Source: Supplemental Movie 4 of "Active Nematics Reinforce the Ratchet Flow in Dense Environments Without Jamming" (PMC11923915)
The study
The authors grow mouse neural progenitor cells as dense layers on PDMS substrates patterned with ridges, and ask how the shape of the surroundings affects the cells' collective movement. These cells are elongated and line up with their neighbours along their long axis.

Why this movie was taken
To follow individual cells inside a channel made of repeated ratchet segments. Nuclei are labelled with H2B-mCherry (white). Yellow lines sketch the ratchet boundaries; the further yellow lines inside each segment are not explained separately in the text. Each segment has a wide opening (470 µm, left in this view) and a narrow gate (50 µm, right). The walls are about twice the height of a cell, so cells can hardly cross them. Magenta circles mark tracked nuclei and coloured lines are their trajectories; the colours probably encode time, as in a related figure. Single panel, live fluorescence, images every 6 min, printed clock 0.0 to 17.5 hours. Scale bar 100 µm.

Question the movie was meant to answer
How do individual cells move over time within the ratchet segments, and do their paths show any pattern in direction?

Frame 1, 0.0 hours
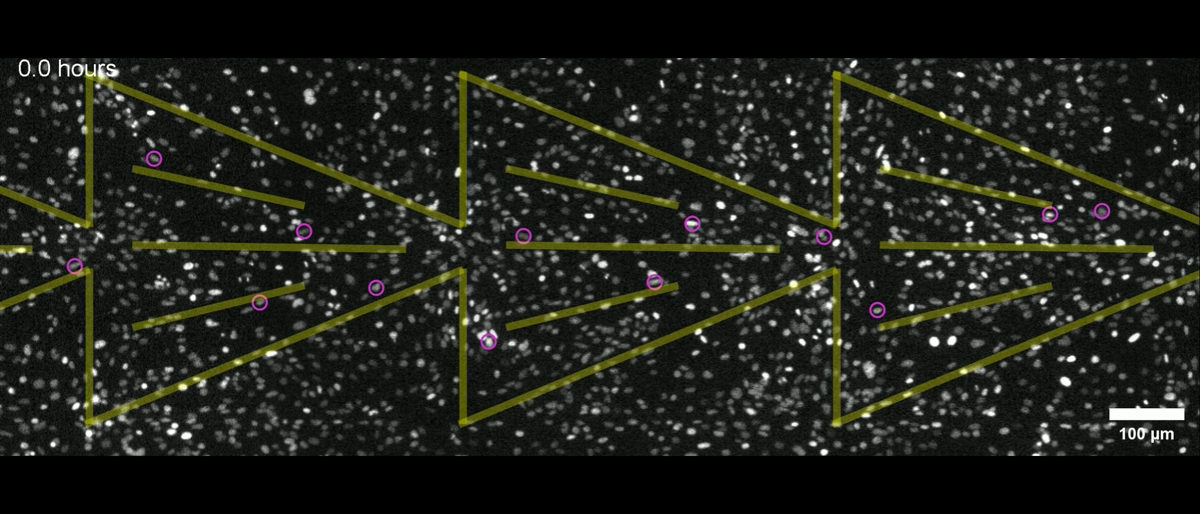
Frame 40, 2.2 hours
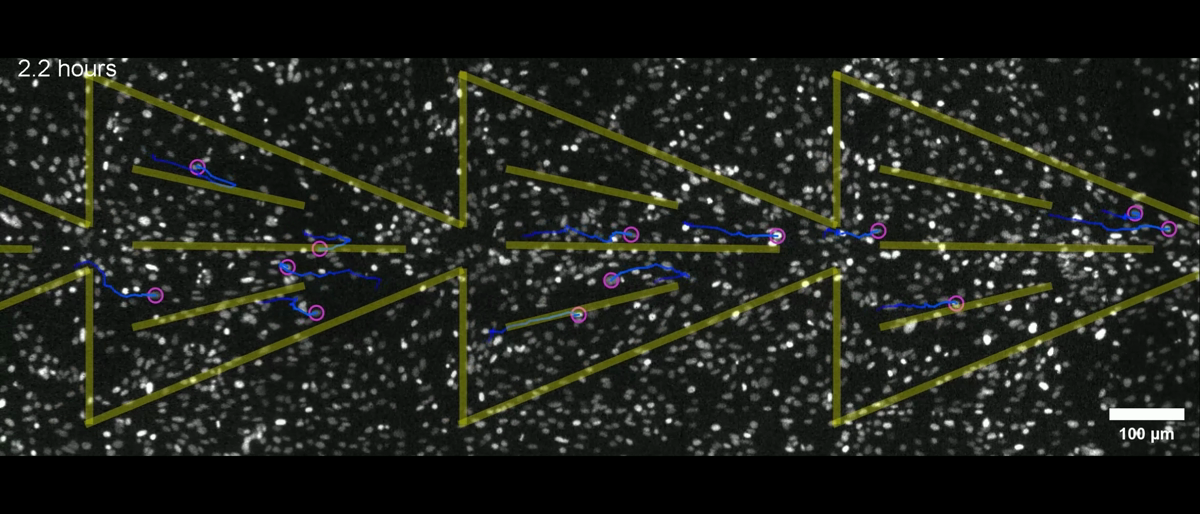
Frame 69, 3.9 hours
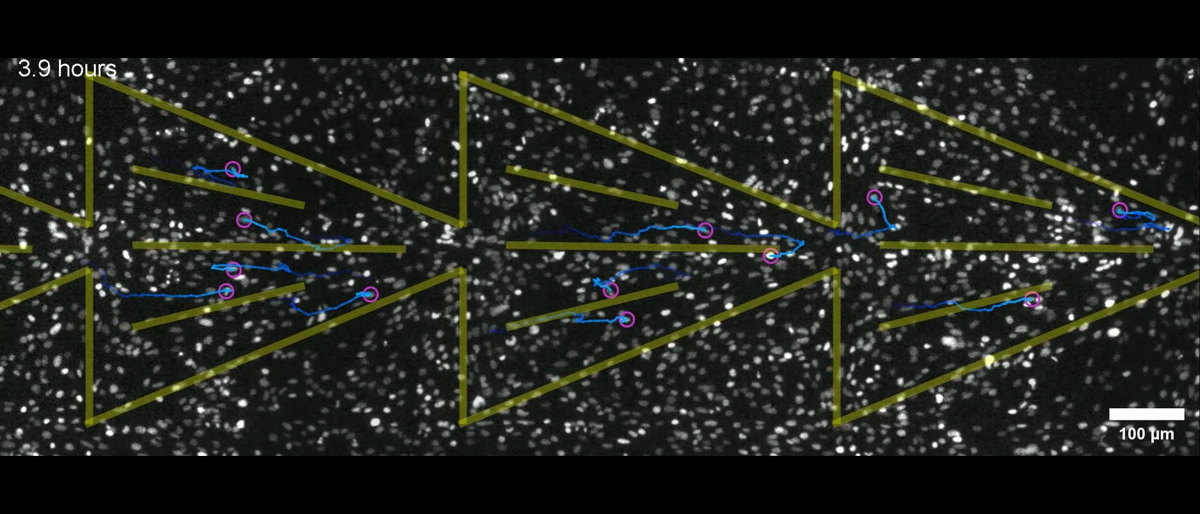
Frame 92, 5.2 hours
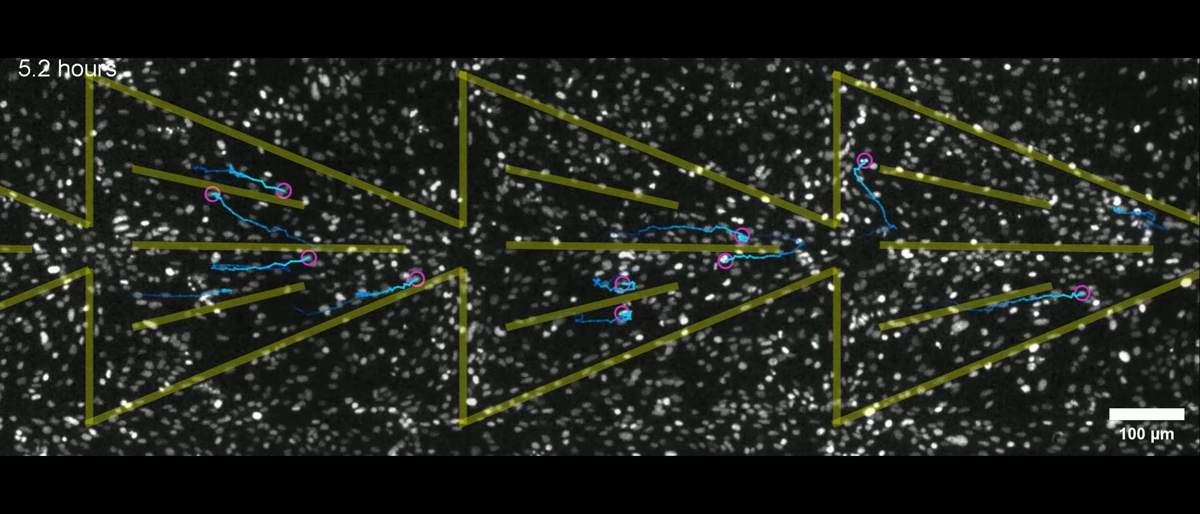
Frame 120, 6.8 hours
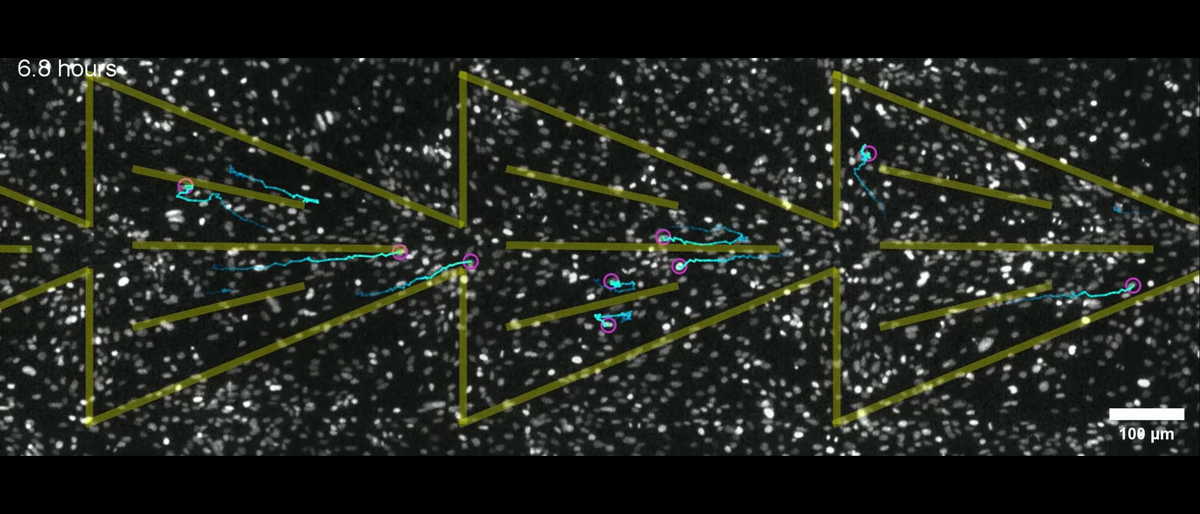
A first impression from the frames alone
The layer drifts weakly gateward although cells run both ways at nearly equal speed. Seen in the tracks and in the measurements in the notes: tracked cells repeatedly reverse, both directions reach similar speeds, about 56% of clear nuclear steps are gateward, and ten of 13 tracked cells end gateward of their start. Most walled pockets outside show almost no drift. Inference: geometry may bias how often cells reverse, or how long a run lasts, rather than how fast they crawl. This would be rectification of a bidirectional nematic crowd. Drift that strengthens toward the gates could partly be continuity, since the same flux must pass through a smaller width.

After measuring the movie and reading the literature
A weak drift rides on back-and-forth cell motion
Neural progenitor cells in ratchet channels shuttle both ways while the crowd drifts slowly toward the narrow gates, as the source paper reports; in this one movie gateward runs last longer and are also slightly faster than backward runs.

The layer drifts toward the gates while cells shuttle both ways. Of 3,290 tracks inside the channel 1,941 end gateward, and mean drift is gateward in 9 of 9 patches. The average is +6.2 um/h with 56% of samples gateward. The whole-field mean is near zero, simulated drift is recovered slightly low, and changing the linking limit does not remove it. All four lanes of Movie S1 drift in their mirrored design directions, and both mirrored splays of Movie S2 drift to their narrow ends.

The reader needs two corrections. The bottom outside band runs backward at 16-24 um/h, while upper pockets are nearly still. And speeds are not quite equal: 32.8 gateward and 27.8 um/h backward.

The reader inferred that geometry biases turning rather than speed. No straight-channel movie exists, so the cause cannot be tested here; only the form of the bias can. Backward runs do end sooner, 0.631 against 0.497 per hour. But gateward runs are also faster in 9 of 9 patches. A model with biased turning only predicts no speed difference and a rate ratio of 1.54, against 1.27 observed. So 'rather than how fast' is not supported.

A plain drift added to symmetric shuttling reproduces the channel averages: rate ratio 1.27, speed excess 6.2 against 6.4 um/h. It is not the whole account. Tested patch by patch, its rate ratio fails beyond two null standard deviations in 4 of 9, with a pattern: backward cells turn more than predicted in all three wide thirds and less in the other six. The pooled agreement is therefore partly cancellation. Near the gate the fastest cells are shifted less than a drift predicts, and a wider linking limit does not change this. The best reading is mixed: something like an added drift, plus turning that depends on position, perhaps reflection at the back wall. Both the authors' active force and wall reflection remain untested here.

Density x drift x width is roughly level over the gate-side 60% but lower at the wide end, so continuity explains only part of the gradient. Track identity agrees with the authors' circles in 81% of steps when nuclei are detected in both frames, and 48% otherwise, so run lengths are approximate.

The source paper already reports the drift, coexisting directions, reversals every 1-2 h, counterflow, mirrored control and acceleration toward narrow ends. Its graphical abstract adds nothing. Direction-resolved run and speed statistics were not found there: a modest addition from one movie.

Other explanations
A. Geometry biases only when cells turn, equal speed (the reader's inference). For: backward runs end sooner in 8 of 9 patches. Against: gateward runs are faster in 9 of 9, and the switching-only null misses speed, occupancy and rate together. Under 10% as sole cause.
B. Added drift alone. For: channel averages. Against: rate ratio fails in 4 of 9 patches with a patterned sign; gate tail deficit persists with wider linking. About 20%.
C. Gateward cells crawl proportionally faster. Against: predicts tail asymmetry rising to 35 um/h; observed 12-14. Under 5%.
D. Stage drift or tracking bias. Against: whole-field mean 0.09, pockets opposite, mirrored lanes and splays flip, simulations and relinking stable. Under 2% for the drift. Identity swaps still limit run lengths.
E. Pure continuity makes drift stronger near gates. Density x drift x width is 3.3-4.2 cells/h over the gate-side 60% but 0.9-2.8 in the wide 40%: fits near the gate, does not close over the segment. Long-track sampling or wall crossing untested.

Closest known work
Nearest, and the only one opened: PMC11923915 (the source). Same drift, reversals, counterflow, mirrored control. Left as new: reversal rate and speed split by direction and position in one movie, and the null comparison.
Not opened, search abstracts only: PMC3798417 (rectified single-cell migration on saw-like elastic gels; durotaxis, not a dense nematic), PMC12470623 (osteoblastic cells biased by arrowhead patterns; not a reversing layer), PMC12392504 (inferred dynamics of single cells on two-state patterns). Nine searches matched titles and abstracts only, so absence in print is weakly tested.

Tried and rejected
Drift alone as a full account: rate ratio fails in 4 of 9 patches. Linking limit as the cause of the gate tail deficit: persists at 13 px. Switching-only and proportional-speed models. Stage drift. Full jitter correction as drift reference, because it would absorb real flow; only fast jitter was removed. Reservoir brightness in Movie S1: weak and confounded; top-panel right/left goes from 1.04 to 1.10, bottom panel shows no clear change in the expected direction. Drift null for the bottom band discarded because its bins pool top and bottom.

